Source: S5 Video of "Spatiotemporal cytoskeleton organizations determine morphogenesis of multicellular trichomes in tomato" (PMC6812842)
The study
The authors measure the shape of tomato (Micro-Tom) trichomes, which are hairs made of a file of cells, film actin and microtubule markers in stable transgenic lines, and study mutants and drug treatments to ask what each cytoskeleton does in trichome cell growth.

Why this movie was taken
It is part of the basic description of microtubule behaviour at successive trichome stages, here the three-cell stage; the related figure gives the cell as the basal cell. The plant is untreated and not a trichome mutant. It expresses EB1a-eGFP (green) from the 35S promoter; EB1 binds the growing plus ends of microtubules, so the marker labels growing ends rather than whole microtubules. Confocal imaging (Zeiss LSM 880), single panel, 10 z-slices at 1 µm steps; the frames are probably projections, but this is not stated. 20 time points, about 10.5 s apart by the printed clock, for about 3 min 19 s. Scale bar 5 µm. The paper does not say which end of the frame points to the trichome tip.

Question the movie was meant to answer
How is the EB1a-eGFP signal distributed in this cell, and does it move, and if so in which directions?

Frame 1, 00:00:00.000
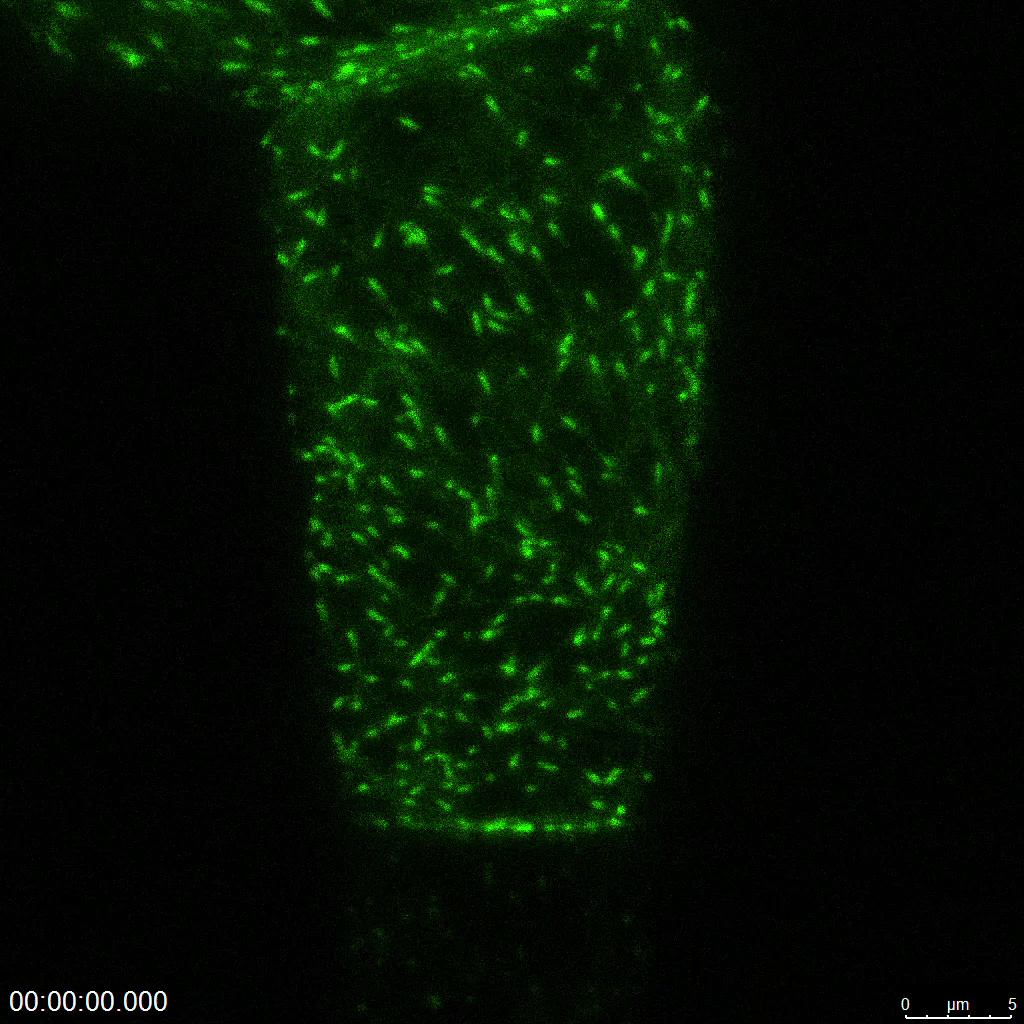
This is an interphase-looking cell in a tomato trichome's file of cells, reported as the basal cell at the three-cell stage. In growing plant cells generally, microtubules lie against the plasma membrane without a centrosome, extend at their plus ends, and help guide cellulose deposition, and so the direction of wall expansion. EB1 recognises the freshly polymerised tubulin cap and falls off as it ages, so each EB1a-eGFP comet marks an end that is growing; shrinking ends and most of the lattice stay unmarked. The movie asks where these ends are and which way they travel.

At this moment the cell has many microtubules growing at once: about two hundred comets, mostly 0.7 to 0.8 µm long, are spread over its surface. Their angles are mixed but not random. In the wider part at least half share one oblique tilt, roughly 45° to the long axis, whereas toward the narrower end nearly transverse comets are the largest group. So the cell probably holds a loosely oblique array that turns more transverse near the cross wall. Comets are also more crowded toward that narrower end, where a row lines the cross wall; this wall is seen edge-on, which stacks signal and may exaggerate its enrichment. A second dense band follows the slanted boundary at the wider end. The adjoining cells carry comets too, though those past the narrow end are faint, probably because they lie out of focus. Faint fibres may be weakly labelled lattices. A still frame gives each comet's axis but not its direction of travel.

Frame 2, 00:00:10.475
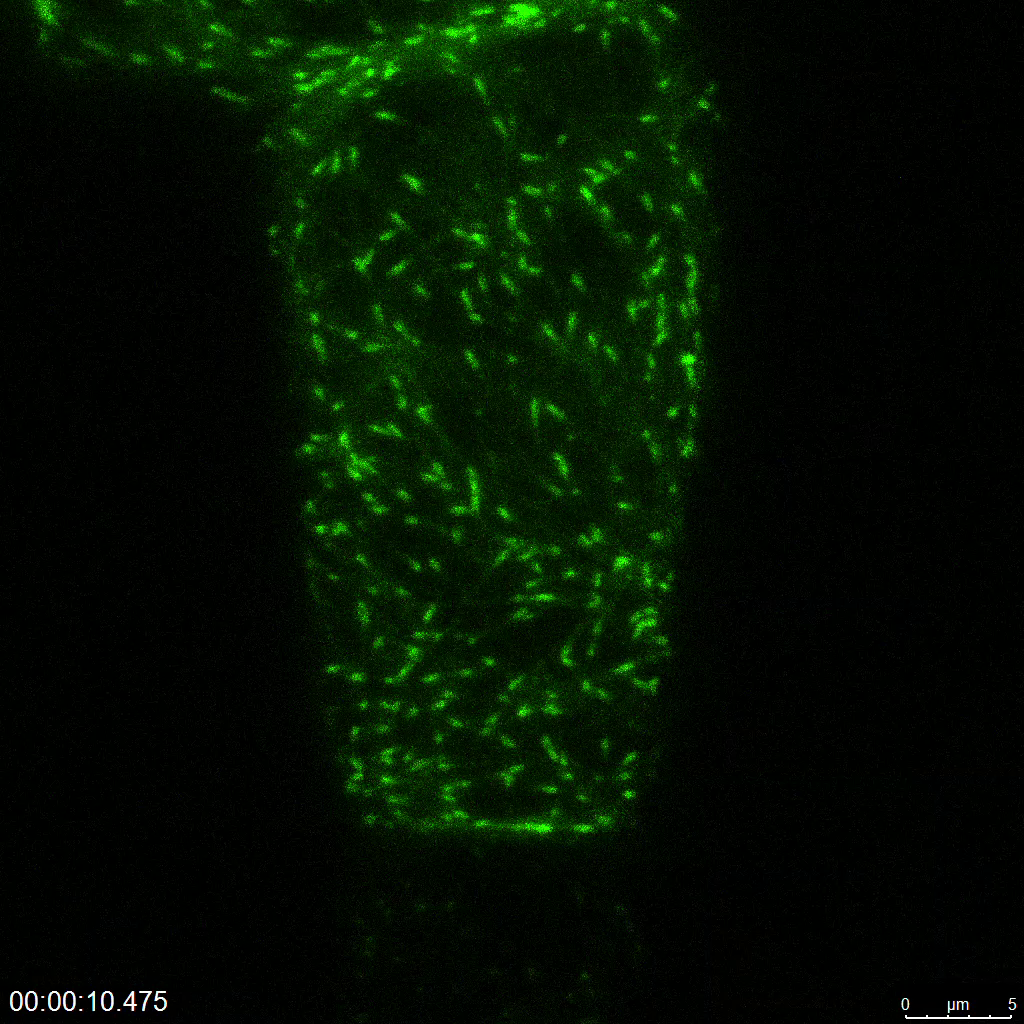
The microtubule plus ends have turned over or moved on almost everywhere in about 10 s, as expected if most are polymerising: few comets keep their positions, while the cross wall and side walls stay put, so the cell itself has not shifted. Each end probably adds tubulin at its tip while EB1a leaves the ageing lattice behind, so the comet advances without any protein being carried along.

The ends already share a heading in the wider half. Taken together, its lengthwise and oblique comets reappear about 1 µm ahead along their own axes on the side facing the wider end, and hardly ever on the other side. That is roughly 6 µm per minute. Single matches remain uncertain, because comets lie about as close together as an end travels between frames; one oblique line of comets shows the step best.

Toward the cross wall, where many comets are nearly transverse, this interval shows no clear preference. The distribution holds: the narrow end stays crowded, and both end boundaries keep their signal while their brightest spots rearrange, suggesting replenishment by growing ends.

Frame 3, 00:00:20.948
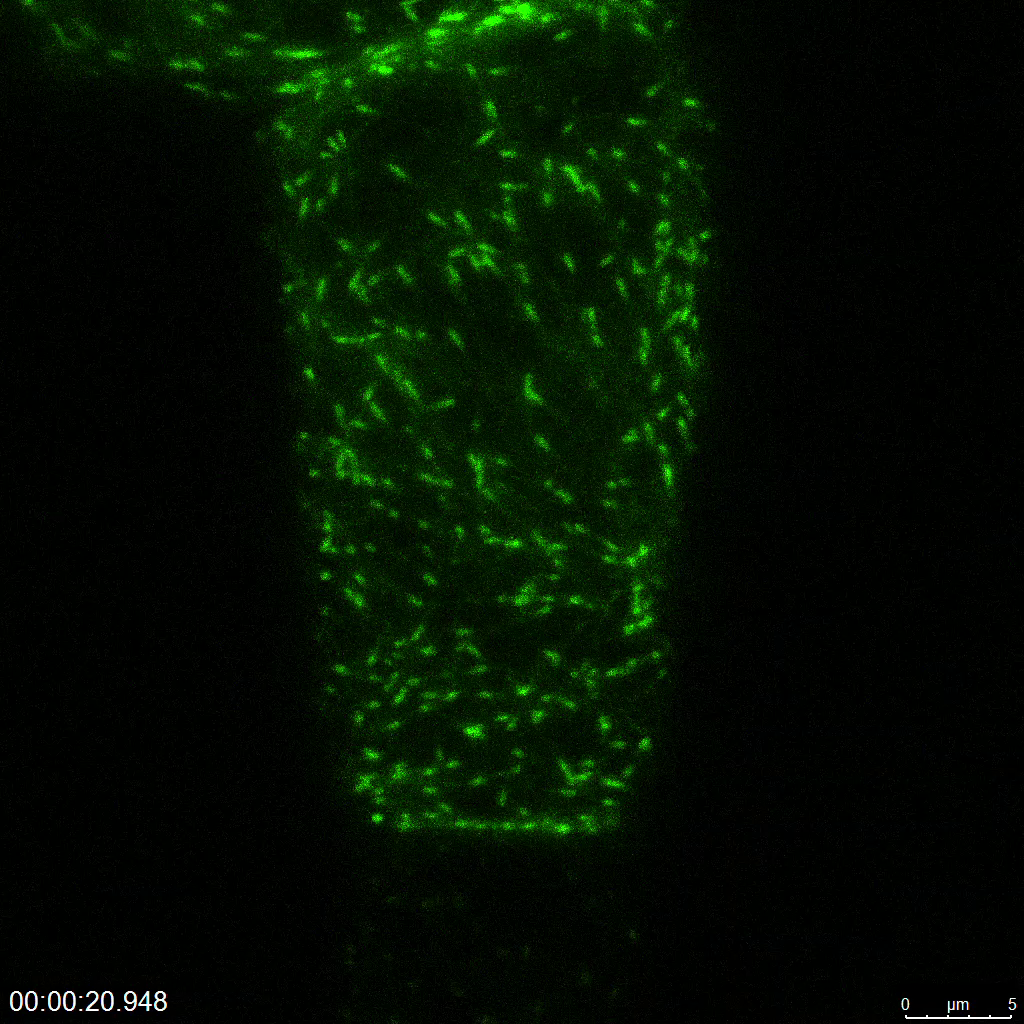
In the sparsely populated middle of the wider half, single microtubules can now be seen growing obliquely toward the wider end. Here comets are far enough apart to match with more confidence: at least five have probably each advanced about 1 µm along their own axes, roughly 6 µm per minute, repeating the previous step. The cross wall has barely moved, so drift cannot explain this.

Shared polarity could arise if new microtubules are nucleated along existing ones. In Arabidopsis epidermal cells most new microtubules start as branches from, or parallel to, older ones [PMC4203123], but nucleation is not visible here. One pair of comets seems to have converged into a bent figure, perhaps growing ends meeting; whether they will cross or bundle is unknown.

The narrow end remains too crowded to assign directions in this interval. Its cross wall keeps a row of EB1a-eGFP spots, now more evenly spread, consistent with continuing turnover of growing ends there.

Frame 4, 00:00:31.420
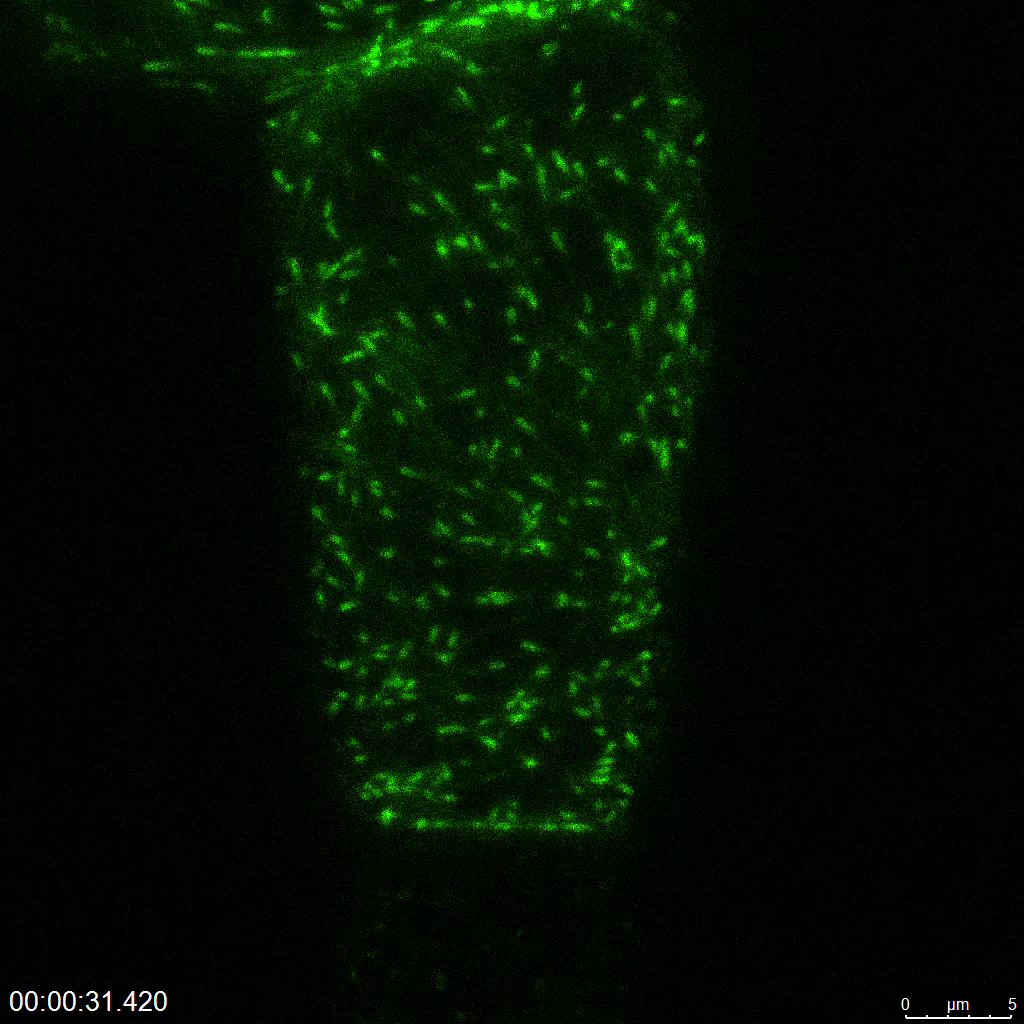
Microtubules in the sparse patch of the wider half are still growing toward that end. At least four well-separated, parallel EB1a-eGFP comets probably advanced another 1 to 1.2 µm along their axes, about 6 to 7 µm per minute. The match to the previous interval suggests steady polymerisation without long pauses. A neighbour tilted the opposite way probably also moved about 1 µm toward the wider end, so these ends share a general heading without forming one parallel array.

The bent pair is now best read as two separate comets, one continuing obliquely and the other more lengthwise. They probably crossed without either end stopping or bundling, although 10 s sampling cannot exclude replacement by new comets.

Toward the narrow end, a few nearly transverse comets may have moved sideways, so the shared heading may be local. Signal persists at the cross wall and slanted boundary while its spots rearrange, consistent with continued turnover of growing ends.

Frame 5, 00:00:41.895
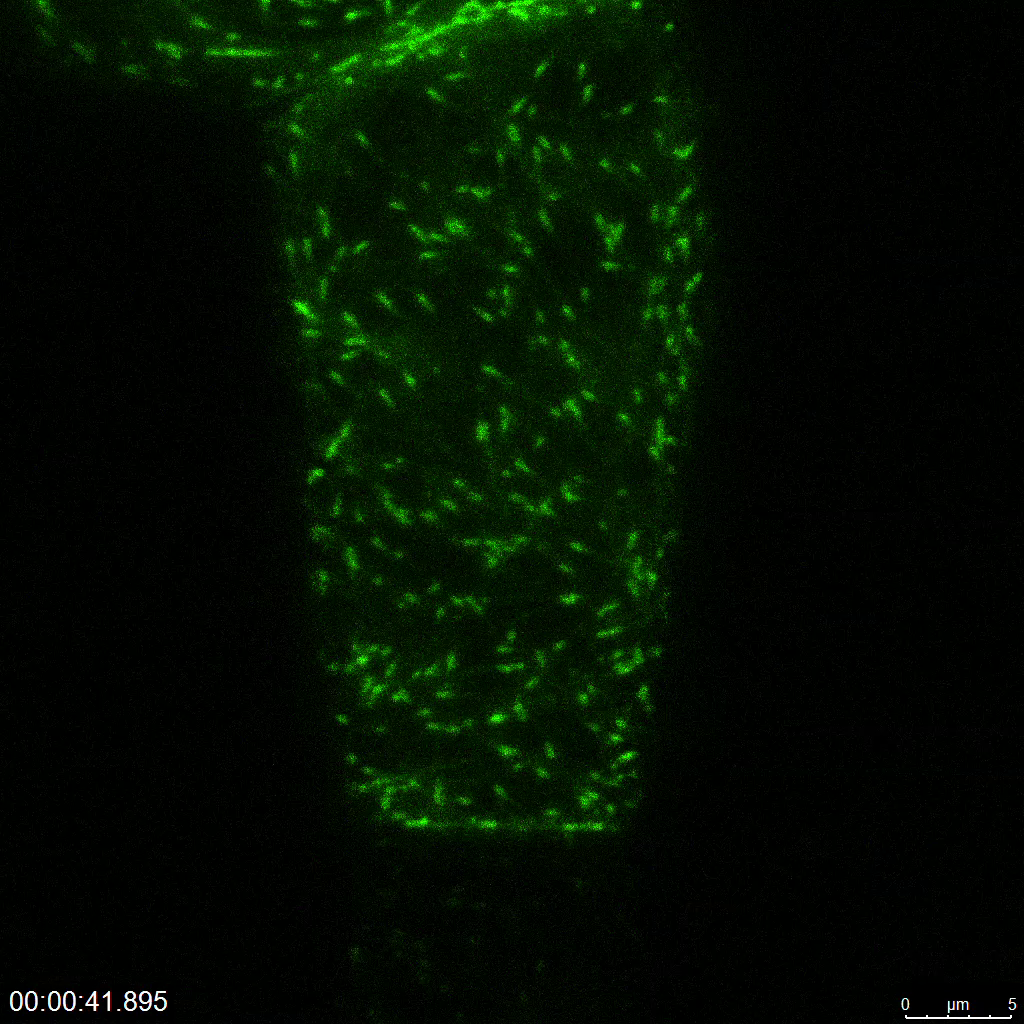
Microtubules are still growing toward the wider end, and the shared heading now extends beyond the first sparse patch. Four isolated EB1a-eGFP comets there probably advanced another 1.1 to 1.3 µm along their axes, about 6 to 7 µm per minute. If they are the ones followed in the previous interval, each end has polymerised for at least 20 s without an obvious pause or catastrophe. Several comets across the wider half make similar shifts, while the stationary cross wall rules out drift.

Nearer the slanted boundary, a few oppositely tilted comets also seem to head toward the wider end. Shared polarity therefore does not require one common angle. Biased nucleation or selective survival of suitably oriented microtubules could produce it, but neither is visible.

In the narrower part the preference is reversed: taken together, comets that are not transverse now more often reappear about 1 µm nearer the cross wall than farther from it. The majority is weaker than in the wider half, and the nearly transverse ends still have several possible matches. The two ends of the cell therefore probably hold arrays of opposite net polarity. Cross-wall signal has broken into different bright stretches, again fitting local turnover.

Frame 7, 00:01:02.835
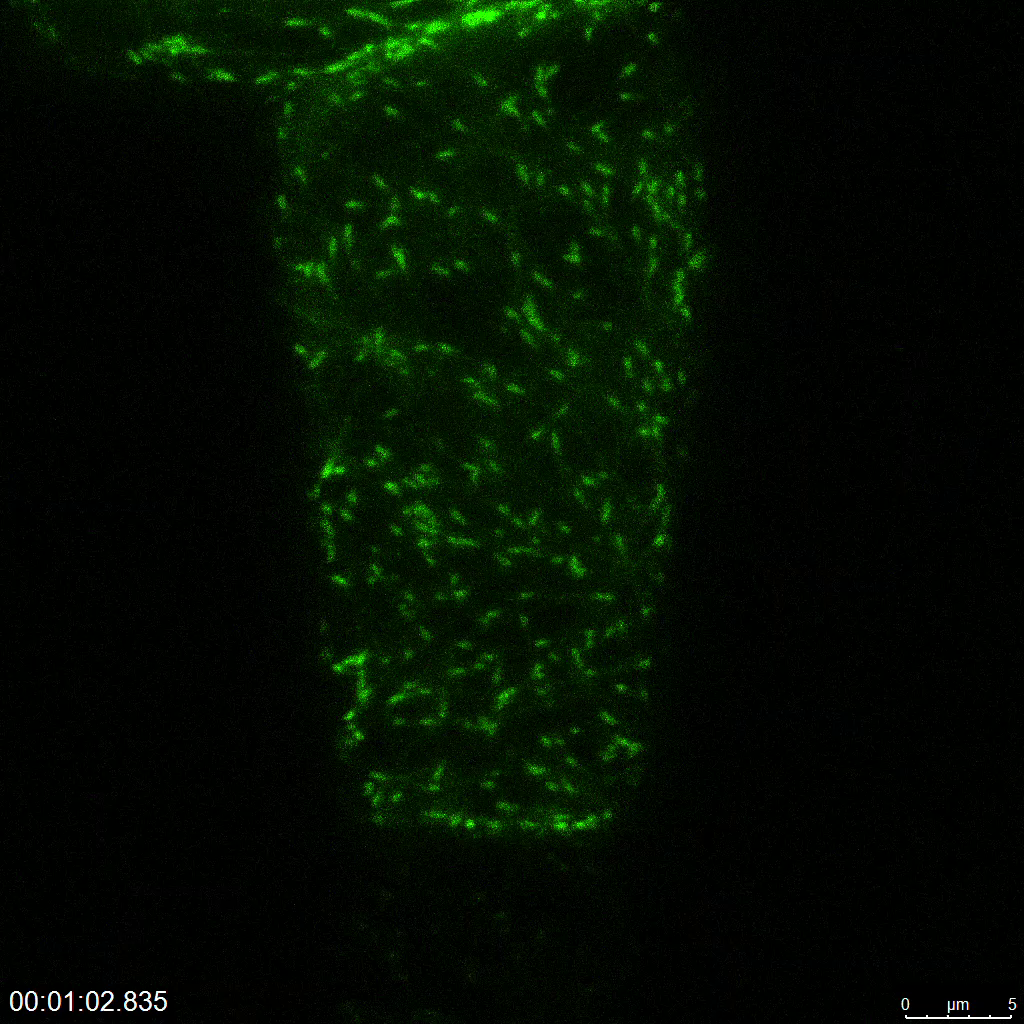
Microtubules in the wider half keep growing toward that end, and several can be followed through the whole interval. An isolated oblique EB1a-eGFP comet probably advanced about 2.4 µm along its own axis in 21 s, roughly 7 µm per minute, so this end apparently kept polymerising without a long pause. Other comets nearby make similar shifts, but where several have converged near one side wall, individual identities are lost.

Behind this group, part of the mid-cell surface now has few growing ends. Ends probably moved out or stopped growing faster than new ones replaced them. Because EB1 marks only growing ends, the gap does not mean that microtubules are absent.

In the narrower half, a transverse comet on a faint straight fibre probably moved sideways, while a nearly lengthwise one advanced about 2.4 µm toward the cross wall. Growth there thus runs across the cell and away from the wider end, in line with the reversed preference seen just before. The cross wall remains populated, its signal now broken into separate spots, consistent with continued turnover.

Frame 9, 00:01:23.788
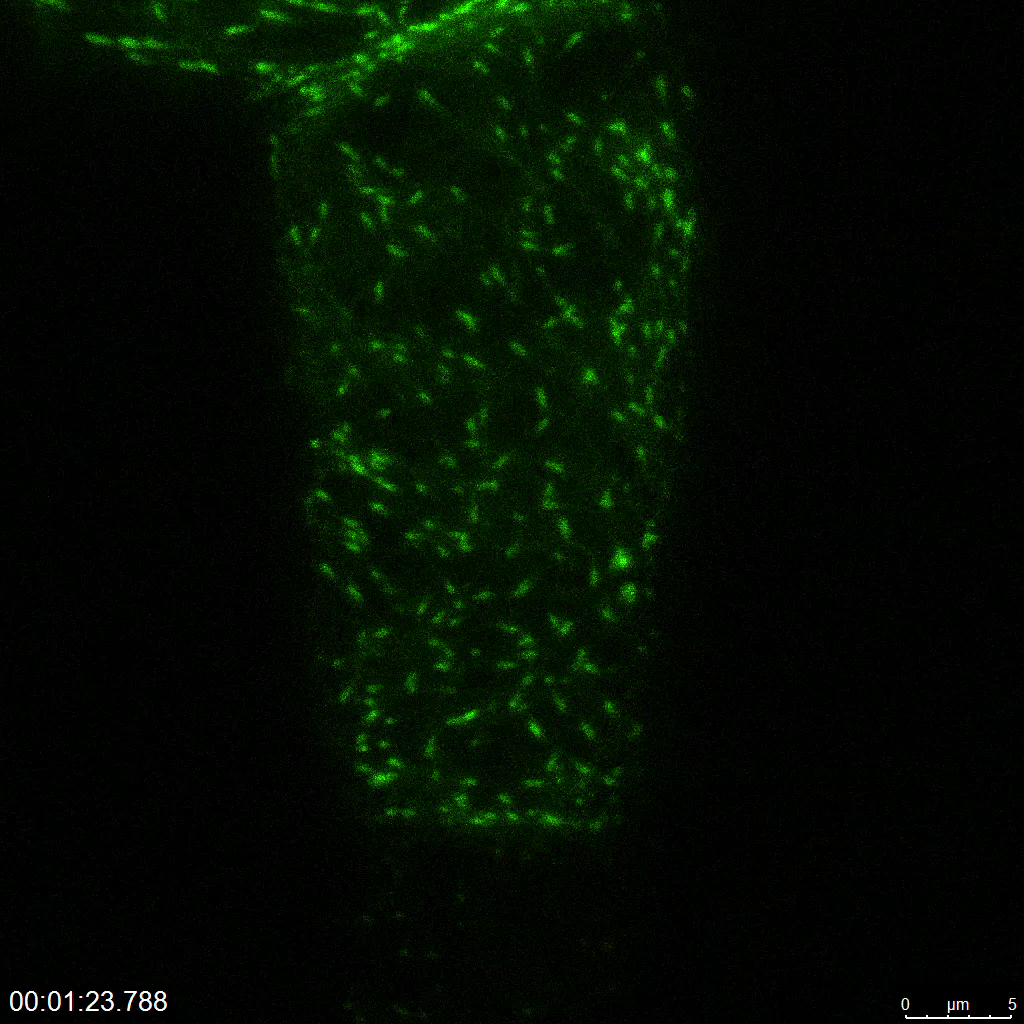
Microtubules in the wider half are still growing obliquely toward that end. Two neighbouring EB1a-eGFP comets can be matched through the interval: they kept nearly parallel paths and each probably advanced 2.2 to 2.5 µm in 21 s, about 6 to 7 µm per minute. This is the clearest sign so far of sustained, same-direction growth. Nearby, a more lengthwise end probably grew out of a cluster toward the same end.

The mid-cell gap has partly refilled with scattered comets, so it was probably a brief imbalance between loss and arrival of growing ends rather than a lasting zone without growth.

In the narrower half, one bright elongated comet probably advanced about 2 µm sideways and slightly toward the narrow end, with a faint fibre trailing behind it, and a nearly lengthwise comet advanced a similar distance toward the cross wall. Such ends grow against the heading of the wider half, although over this interval the narrower half as a whole shows no clear majority. Two rounded bright patches near a side wall may be overlapping comets or EB1a accumulations. The cross wall remains populated.

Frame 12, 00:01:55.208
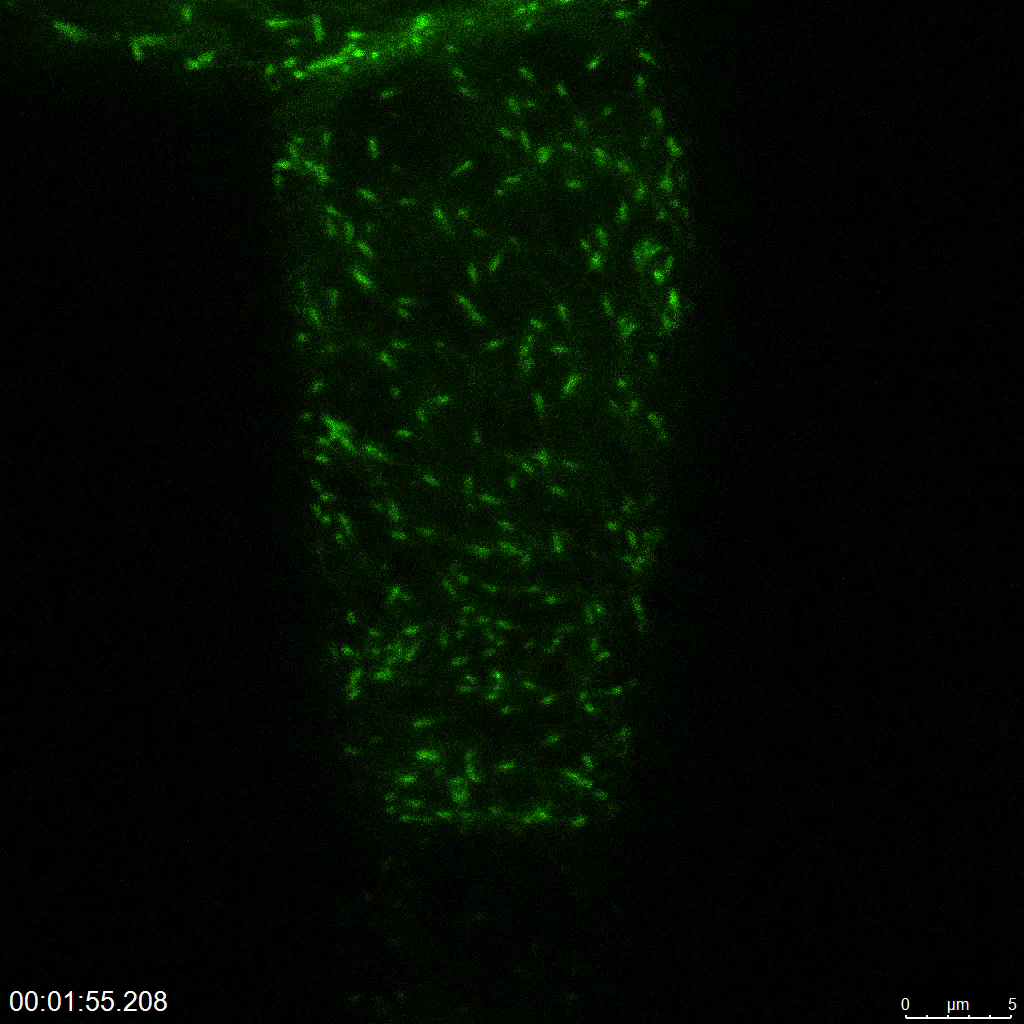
Microtubules in the wider half continue to add tubulin toward that end. One oblique EB1a-eGFP comet in the middle of the cell can probably be followed throughout, advancing about 2.8 µm in 31 s (5 to 6 µm per minute), so this end may have grown for half a minute without catastrophe.

Beside one side wall at mid-length, a slanted group of comets has persisted near the same place, although any one end should have travelled about 3 µm. Successive ends are probably using a shared track there, perhaps a bundle or existing microtubules that guide new ones, while neighbouring patches reshuffle freely.

The two rounded patches near the opposite side wall have broken up into small comets, favouring overlapping growing ends over stable EB1a accumulations. In the narrower half the bright sideways comet can no longer be identified, but the lengthwise one near it probably continued about 3 µm toward the cross wall, so at least one end there has kept growing away from the wider half. The surface near the cross wall now carries fewer comets, and the edge-on line along the wall has dimmed more than the rest of the cell, though spots remain on it.

